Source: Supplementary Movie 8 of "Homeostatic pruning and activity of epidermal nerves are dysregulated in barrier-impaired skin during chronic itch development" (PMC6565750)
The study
The authors image sensory nerve endings in the epidermis of living, anaesthetised mice, together with the tight junctions (TJs) between keratinocytes, in normal skin and in models of chronic itch, to learn how nerves and the barrier are arranged as the epidermis turns over.

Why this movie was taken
It is a close-up from the ear epidermis of a Spade mouse (Jak1 point mutation causing barrier impairment and spontaneous dermatitis; skin score 1), for comparison with control skin. ZO-1-Venus (green) labels keratinocyte TJs; Nav1.8-tdTomato (red) labels epidermal sensory nerve fibres. Three panels show the same volume, drawn in a 3D box: merge (left), ZO-1-Venus (middle), Nav1.8-tdTomato (right). Intravital confocal z-stacks, projection depth 18.5 µm; the printed clock (h:mm:ss) runs from 0:00:00 to 3:50:00, with about 24 distinct frames, so roughly 10 min apart. Scale bar 5 µm.

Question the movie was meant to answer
In Spade epidermis, how do TJs and nerve fibres lying at the same place change over several hours, and what happens to the fibres where the two meet?

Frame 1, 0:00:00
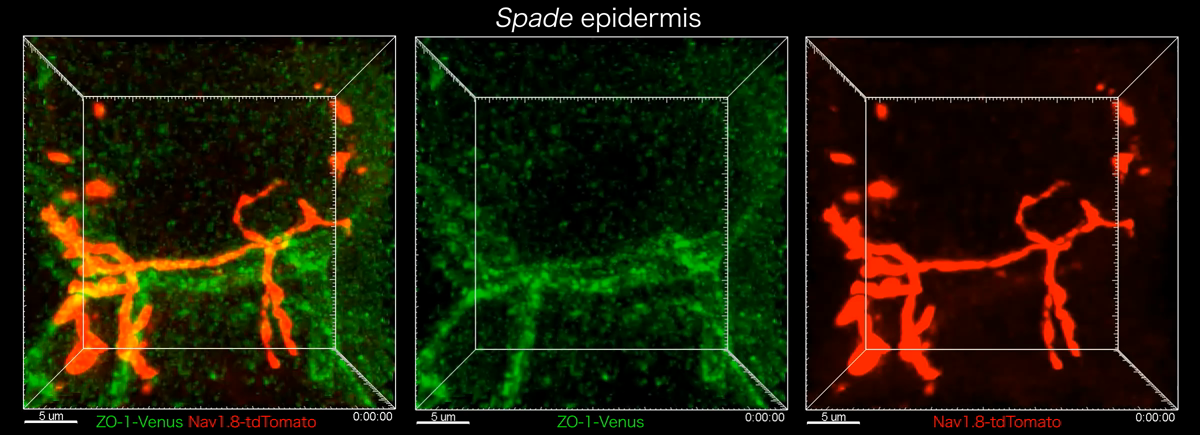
The outer ear epidermis is a stack of keratinocytes moving outward as they differentiate, with tight junctions sealing one granular layer (SG2 in mouse ear, PMC5127639) into a barrier. ZO-1, the scaffold that anchors the junction strands to actin, marks those cell borders. Nav1.8 fibres are free endings of mainly nociceptive and itch-sensing neurons, which branch between keratinocytes. In healthy skin they are thought to stay beneath the barrier, so as cells build new junctions and dismantle old ones, the endings must be repositioned or trimmed. In Spade mice, overactive mutant Jak1 leads to barrier impairment and dermatitis; the movie asks whether this coordination still holds where fibre and junction meet.

At the start, the border already carries two grainy ZO-1 strands about 2 µm apart, and a thin, unbroken fibre runs along one of them. The fibre links a thick arbor on one side to a branch point on the other, where finer branches spread out. The strand without the fibre is the stronger one, and ZO-1 is densest where the border meets another beyond the branch point. In normal ear skin, paired strands mark a keratinocyte in transit: a smaller junction ring forms beneath an older one, which then disappears (PMC5127639). The pair here may be two such generations. The overlap places fibre and junction close together, but projection cannot prove contact or crossing. One fine branch is beaded, perhaps with normal varicosities or early degeneration. Separate tdTomato pieces may be detached fragments or fibres leaving the volume.

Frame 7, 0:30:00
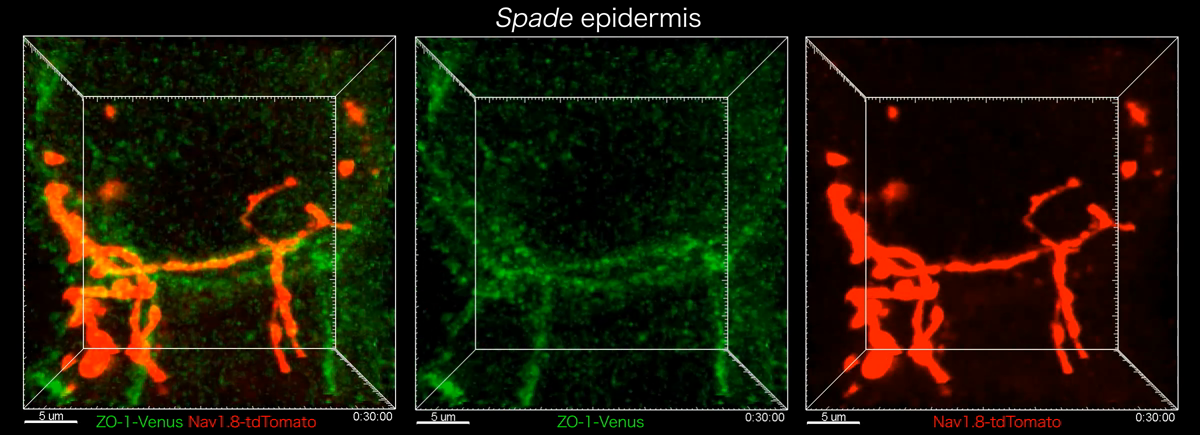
The fibre and the junction still run together after half an hour, but both are being remodelled. The connecting fibre stays continuous, and its narrowest point is now a neck where it joins the thick arbor. The mid-fibre narrowing seen at the start has filled out, so calibre varies along a living axon and a neck alone does not prove imminent severing. The curved fine branch is thinner and more beaded, especially near its base, which could mean cytoplasm redistributing, early degeneration or the branch tilting out of the volume.

The two ZO-1 strands persist about 2 µm apart, but their balance has reversed. The strand without the fibre has lost about a third of its signal since the start, while the strand along the fibre holds steady. ZO-1 also weakens, without disappearing, at the meeting point beyond the branch point, and the border that runs down through the thick arbor dims after a brief rise at 0:10. This selective loss fits keratinocytes dismantling an older set of junctions while a replacement stays in place, though a tilted or sinking border could look similar. One separate tdTomato piece is fading, consistent with clearance of debris or movement out of the volume. No break has occurred at the fibre–junction overlap.

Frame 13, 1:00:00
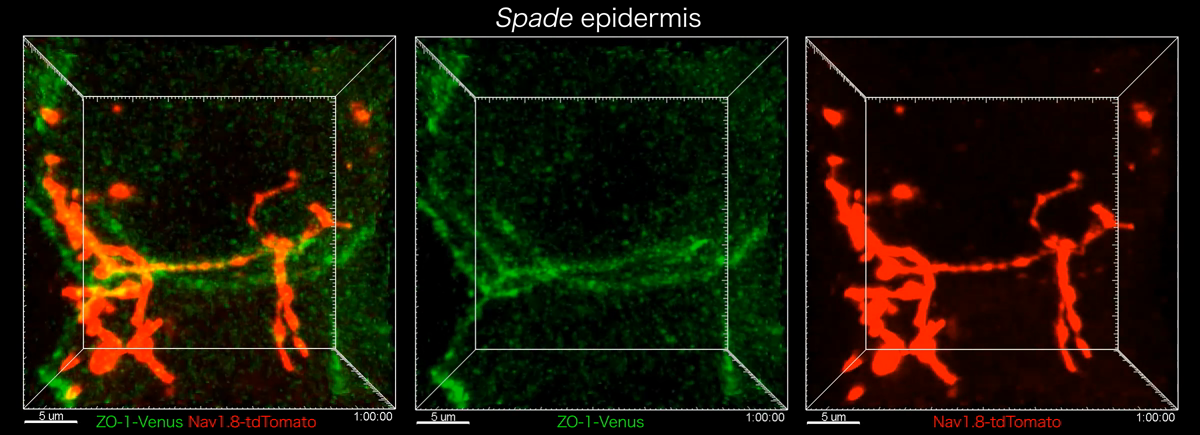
The connecting fibre has changed from a smooth cable to a string of beads along the junction. The neck beside the thick arbor refilled by 0:40, so it was not a committed break site; the fibre was still fairly even then, became lumpy by 0:50 and was clearly beaded by 1:00. TdTomato links remain between beads, weakest in the half nearer the branch point, so severing is not established. The thick arbor stays solid, although its saturated signal could hide a modest general loss. Beading probably reflects local cytoskeletal failure, perhaps calcium-driven, or squeezing by neighbouring keratinocytes, and often precedes axon fragmentation elsewhere, though it can be reversible.

Meanwhile the keratinocytes are taking apart some of their junctions. The ZO-1 border that ran through the arbor disappears between 0:40 and 0:50, and the strand without the fibre fades further, while the fibre-associated strand keeps its strength. The paired strands now also show on the adjoining edge beside the arbor, as expected of one junction ring lying inside another. The fibre follows the inner strand, which in normal skin is the newer one (PMC5127639). This places the beading where junctions are being remodelled, though projection cannot show whether remodelling causes it.

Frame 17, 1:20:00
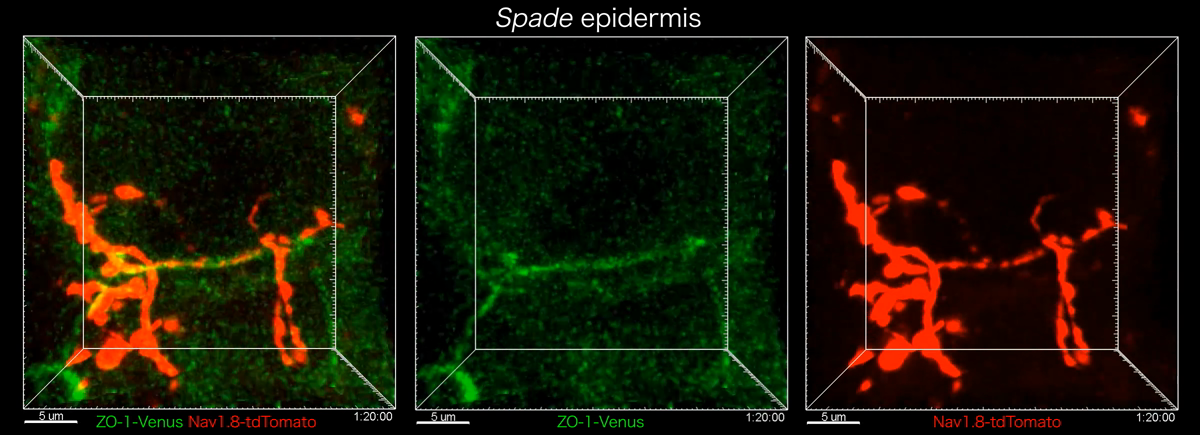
The border is resolving from two junction strands into one, and the fibre lies along the strand that remains. By 1:10 the second ZO-1 strand has become diffuse, and by 1:20 it is barely visible while the fibre-associated strand is a narrow, continuous line. This fits the older, outer junction being dismantled after its inner replacement forms, so the fibre probably runs along the newer one. Neighbouring ZO-1 borders also dim, however, so some may have shifted in depth.

Along this strand the axon loses more calibre: its beads shrink and the dim gaps between them widen, from an apparent width of about 1.2 µm at the start to 0.7 µm, although the neighbouring arbor stays thick. Local thinning is therefore more likely than bleaching. Some gaps look nearly empty, but links too thin to detect may persist, so this could be approaching fragmentation or a deep but reversible constriction. The ZO-1 line beside the beads stays unbroken.

The thinning extends beyond the branch point: a gap opens at 1:20 in the link to the outermost ending, and the curved fine branch dims from its tip, leaving a thin arc. An arc of tdTomato dots appears between a bright piece beside the arbor and the middle of the connecting axon; it could be debris or another thin fibre entering the volume.

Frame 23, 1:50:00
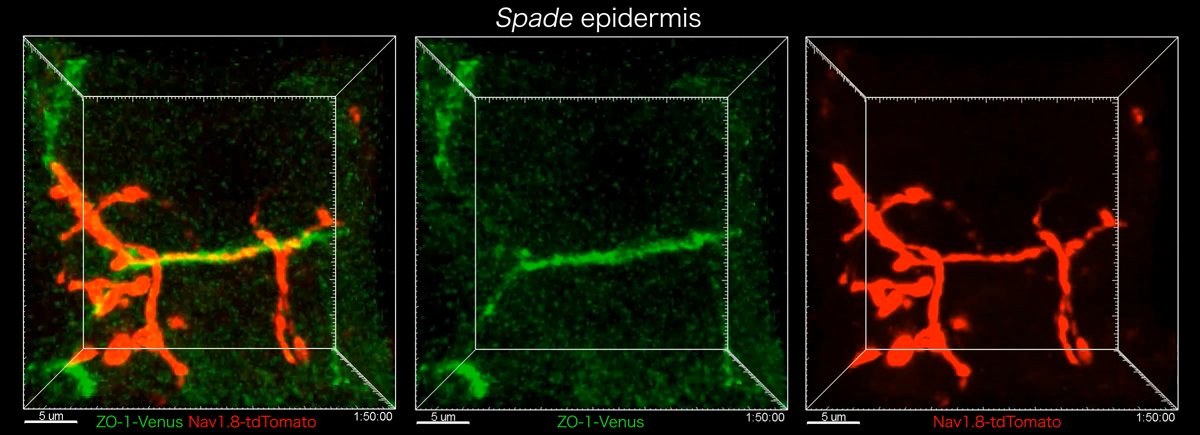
The connecting axon recovers instead of fragmenting. By 1:30 its mid-fibre beads have merged into longer segments, but its end at the branch point pulls thin and at 1:40 shows a gap with almost no tdTomato. Ten minutes later that gap is bridged, and by 1:50 the fibre is nearly even. Shifting, refilling gaps suggest that a thin membrane tube persisted and cytoplasm flowed back into it, perhaps as local squeezing eased or the cytoskeleton recovered. Regrowth across true breaks this quickly is less likely. The contrast with real fragmentation is clear in other recordings from this study: in a control field, fibres near a forming junction went from smooth to isolated round beads within about 12 min and did not rejoin.

Over the same period, ZO-1 nearly doubles along the fibre as one continuous strand, probably as the surviving junction matures, though a border elsewhere also brightens, so a depth shift may contribute. The fibre therefore tolerates close association with a strong junction here.

The finer endings fluctuate too. The link to the outermost ending has closed again by 1:30, while the curved branch fills at 1:30 and then shortens to a stub with a faint tip, through retraction or emptying. An apparently separate piece beside the arbor now joins it, so it was probably a living branch rather than debris.

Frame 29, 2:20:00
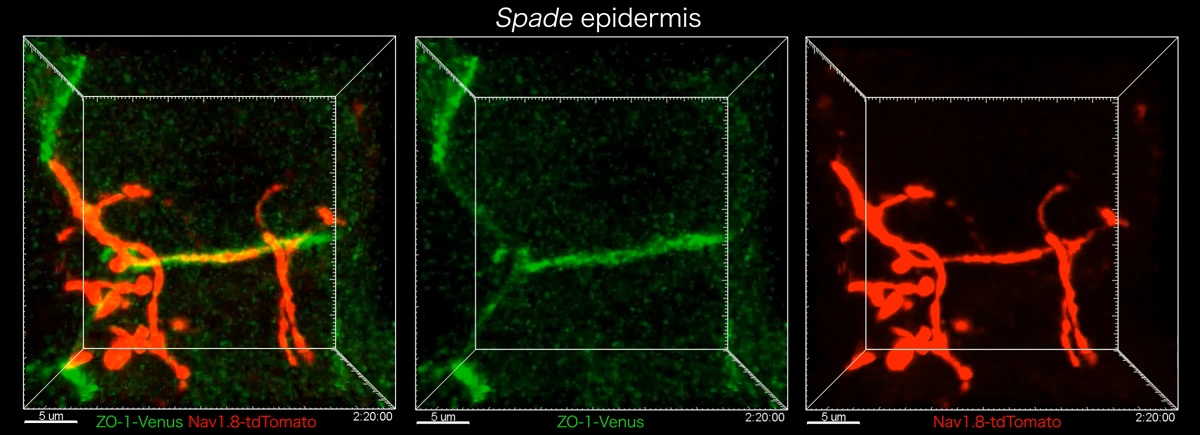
The fine curved ending is recovering: by 2:00 its tdTomato signal again traces most of the arc from base to tip, and it persists, still thin and beaded, through 2:20. Refilling of a persisting thin process or rapid regrowth could explain this, as could a return from another depth. Refilling would match what the connecting axon did.

That axon remains continuous beside the junction, its calibre still fluctuating mildly: finely beaded at 2:00–2:10, fuller along mid-fibre by 2:20, with its branch-point end completely refilled. Just beyond the branch point, however, the link to the outermost ending thins to a faint thread at 2:20. This link already opened and closed once around 1:20, so the thinning need not be a commitment to separate.

The keratinocyte borders are also becoming better defined. A faint ZO-1 line now connects the strengthening neighbouring border to the vertex beside the thick arbor, probably where three cells meet. Junction assembly or a shift in depth could reveal it. So far, the fibre and the junction coexist without a lasting break where they overlap.

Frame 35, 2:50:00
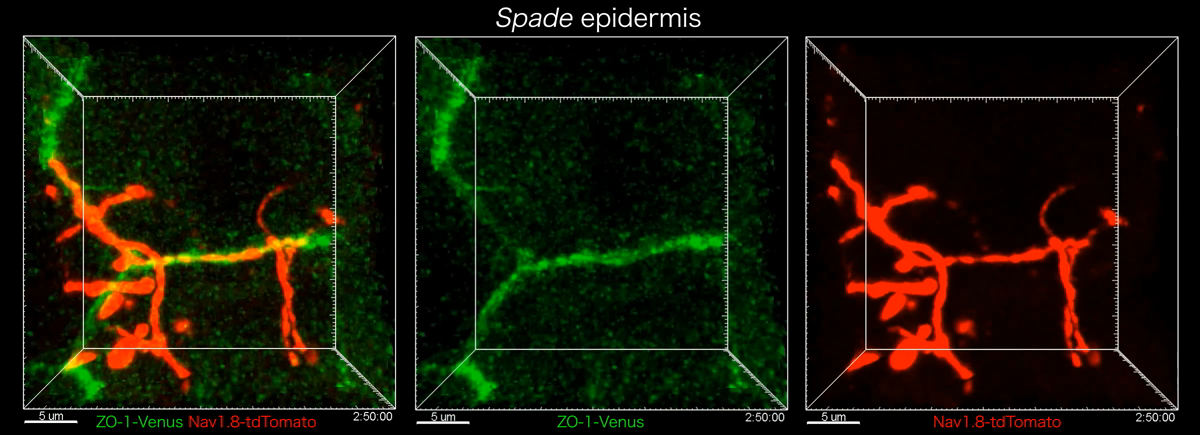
The keratinocytes are strengthening their meeting point beside the thick arbor. The ZO-1 line leading away from this vertex, thin but present through the preceding hour, becomes a broad, continuous strand by 2:40, about 40% brighter, and persists at 2:50; the third border remains weak. Because the fibre-associated junction keeps a steady strength throughout, this may reflect local junction reinforcement, though a tilted border coming into view could contribute.

The axon tolerates this change. It becomes mildly beaded again at 2:30, then fills into longer segments by 2:40–2:50, repeating the earlier reversible cycle. The curved ending loses visible continuity at its base at 2:40 and regains a thin link by 2:50, again favouring a persisting tube that empties and refills. The arc of dots near the arbor keeps its path, reaching toward the connecting fibre at 2:30, so a very thin process is now likelier than scattered debris. Beyond the branch point, the link to the outermost ending cycles within 20 min: it is a row of small beads at 2:30, a solid fibre at 2:40 and barely resolvable at 2:50. Neighbouring branches thus fill and empty at different times, which points to local events in each branch rather than a change in imaging.

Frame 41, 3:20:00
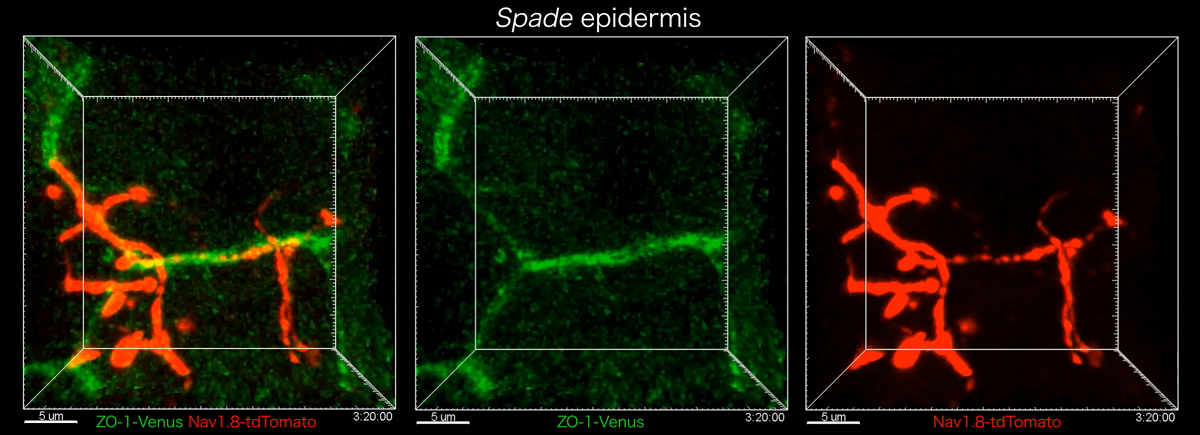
The connecting axon enters another beading cycle along the junction, and this one is more pronounced than the last, matching the depth of the first at 1:20. It is nearly continuous at 3:00, but by 3:10 its half nearest the arbor has thinned to small beads, while a fuller segment persists toward the branch point. By 3:20 some gaps look almost empty. Given the earlier recoveries, this still does not prove severing.

A branch within the thick arbor, away from the main overlap, also pinches at 3:20, and the curved ending thins again. Calibre instability is therefore not confined to the fibre–junction overlap; shared tissue strain or axonal stress could contribute. The link to the outermost ending is thicker at 3:00, but it becomes a string of beads at 3:10 and fainter at 3:20, so that ending is losing its connection.

The fibre-associated ZO-1 strand stays strong and unbroken beside the beads, and ZO-1 spreads at its branch-point end, where a second border starts to emerge. At the arbor-side vertex, the previously strengthened border dims while the third becomes traceable. Changing depth or ongoing junction turnover could explain both.

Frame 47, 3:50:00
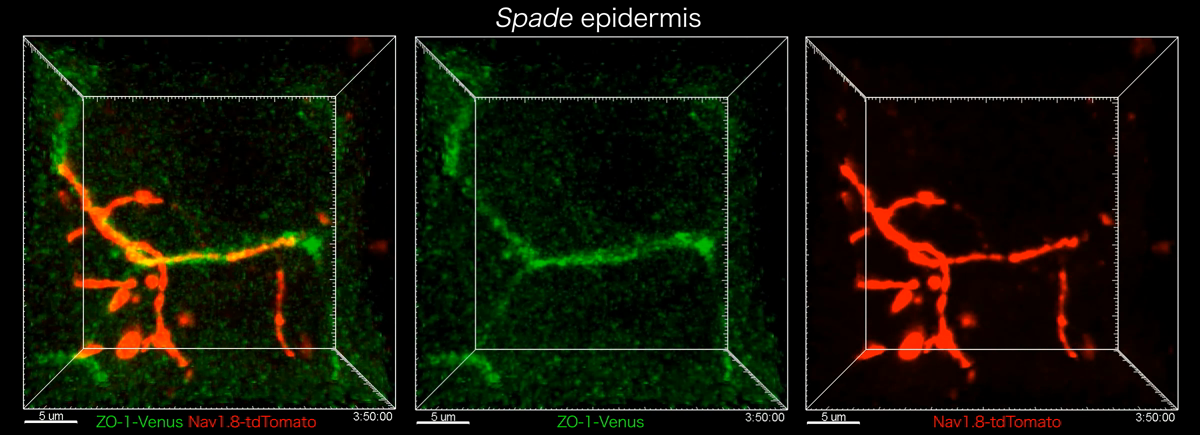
The axon's side branches lose their visible connections around the branch point, while the connecting axon along the junction recovers again. The curved ending is a faint remnant by 3:30 and essentially gone by 3:40, and the outermost ending is cut off from 3:30 and shrinks to an isolated spot. The long branch leading away from the junction, which had two strands at 3:20, keeps only one by 3:30, leaving a dim, separate bulb at the far end of the lost strand. The remaining strand still reaches the branch point at 3:30 through a thinned neck, but a gap of about 0.5 µm opens there at 3:40 and exceeds 1 µm by 3:50. This could be pruning just beside the ZO-1 strand, although undetectably thin links or a depth shift remain possible, and earlier gaps refilled.

The connecting axon's beads merge into two longer segments around one narrow mid-fibre gap, while ZO-1 remains continuous beside it. Its recovery while its neighbours fade argues against bleaching as the main cause. The overlap therefore persists through nearly four hours of fluctuating calibre, without proven lasting severance. Within the arbor, a rounded tip also separates from its branch, so fragmentation is not unique to the junction.

The keratinocytes keep exchanging borders: at the arbor-side vertex the third border becomes strong at 3:30 while the formerly strong one almost disappears, and another sharpens near the branch point.

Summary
In the outer epidermis, keratinocytes replace tight junctions as they move outward, and free sensory endings among them must adjust. Here a Nav1.8 axon ran along a ZO-1 border for nearly four hours. The border carried two strands about 2 µm apart from 0:00. The strand without the fibre was the stronger at first, faded steadily and was gone by 1:30; the fibre's strand then nearly doubled in ZO-1 by 1:40 and stayed strong. This fits a new junction replacing an old one, as described in normal ear skin (PMC5127639), though depth changes could contribute.

The axon repeatedly beaded and refilled: deeply at 1:00–1:20, nearly even by 1:50, mildly at 2:00–2:10 and 2:30, deeply again at 3:10–3:20, and partly recovered at 3:50 with one narrow gap. An apparent gap at its branch-point end at 1:40 was bridged by 1:50. A lasting thin tube that empties and refills explains this best. The curved ending shortened by 1:40–1:50, returned by 2:00 and was gone by 3:40. The outermost ending was cut off by 3:30, and the long branch by 3:40.

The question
The movie answers partly. It shows the junction consolidating (0:00, 1:00, 1:50) while the fibre stays alongside it, changing calibre without proven lasting severance at the overlap (1:50, 2:50, 3:50). Near the branch point, beside the same ZO-1 strand, side branches lose visible continuity (3:30–3:50), consistent with late pruning. In a control field from the same study, fibres near a forming junction broke into isolated round beads within about 12 min and never rejoined; this axon did not. Spade skin can still fragment fibres, because another Spade recording shows a fibre beading within 10 min and largely disappearing over the next hours. So the difference may lie in when and where pruning occurs, not in the ability to prune. One field of each cannot settle this. Projection cannot show whether the fibre lies beneath, touches or crosses the junction, and depth shifts could hide links.

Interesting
First, axon beading can reverse within tens of minutes, so beads alone may not signal degeneration. Links of fluctuating calibre seem to recover, whereas separate round beads in the control and the other Spade field did not. I am fairly sure of the cycles, but not of their cause. A membrane label with a calcium reporter could show whether the tube persists and whether calcium rises precede beading.

Second, the axon stays aligned with one ZO-1 strand as the other fades. The fibre might follow cell edges, or be carried by them. Confidence is high for the alignment and low for guidance. Measuring fibre–junction distance in unprojected stacks, against randomly placed fibres, would test it.

Third, the long branch has two strands until 3:20 but one from 3:30, just before its link to the axon opens at 3:40. A separate bulb stays behind where the lost strand ended, so loss is likelier than overlap. Confidence is moderate. Sparse labelling and a phagocyte or keratinocyte uptake marker could show what removes the strand; in adult zebrafish epidermis, Langerhans cells engulf axon debris (PMC10110399).

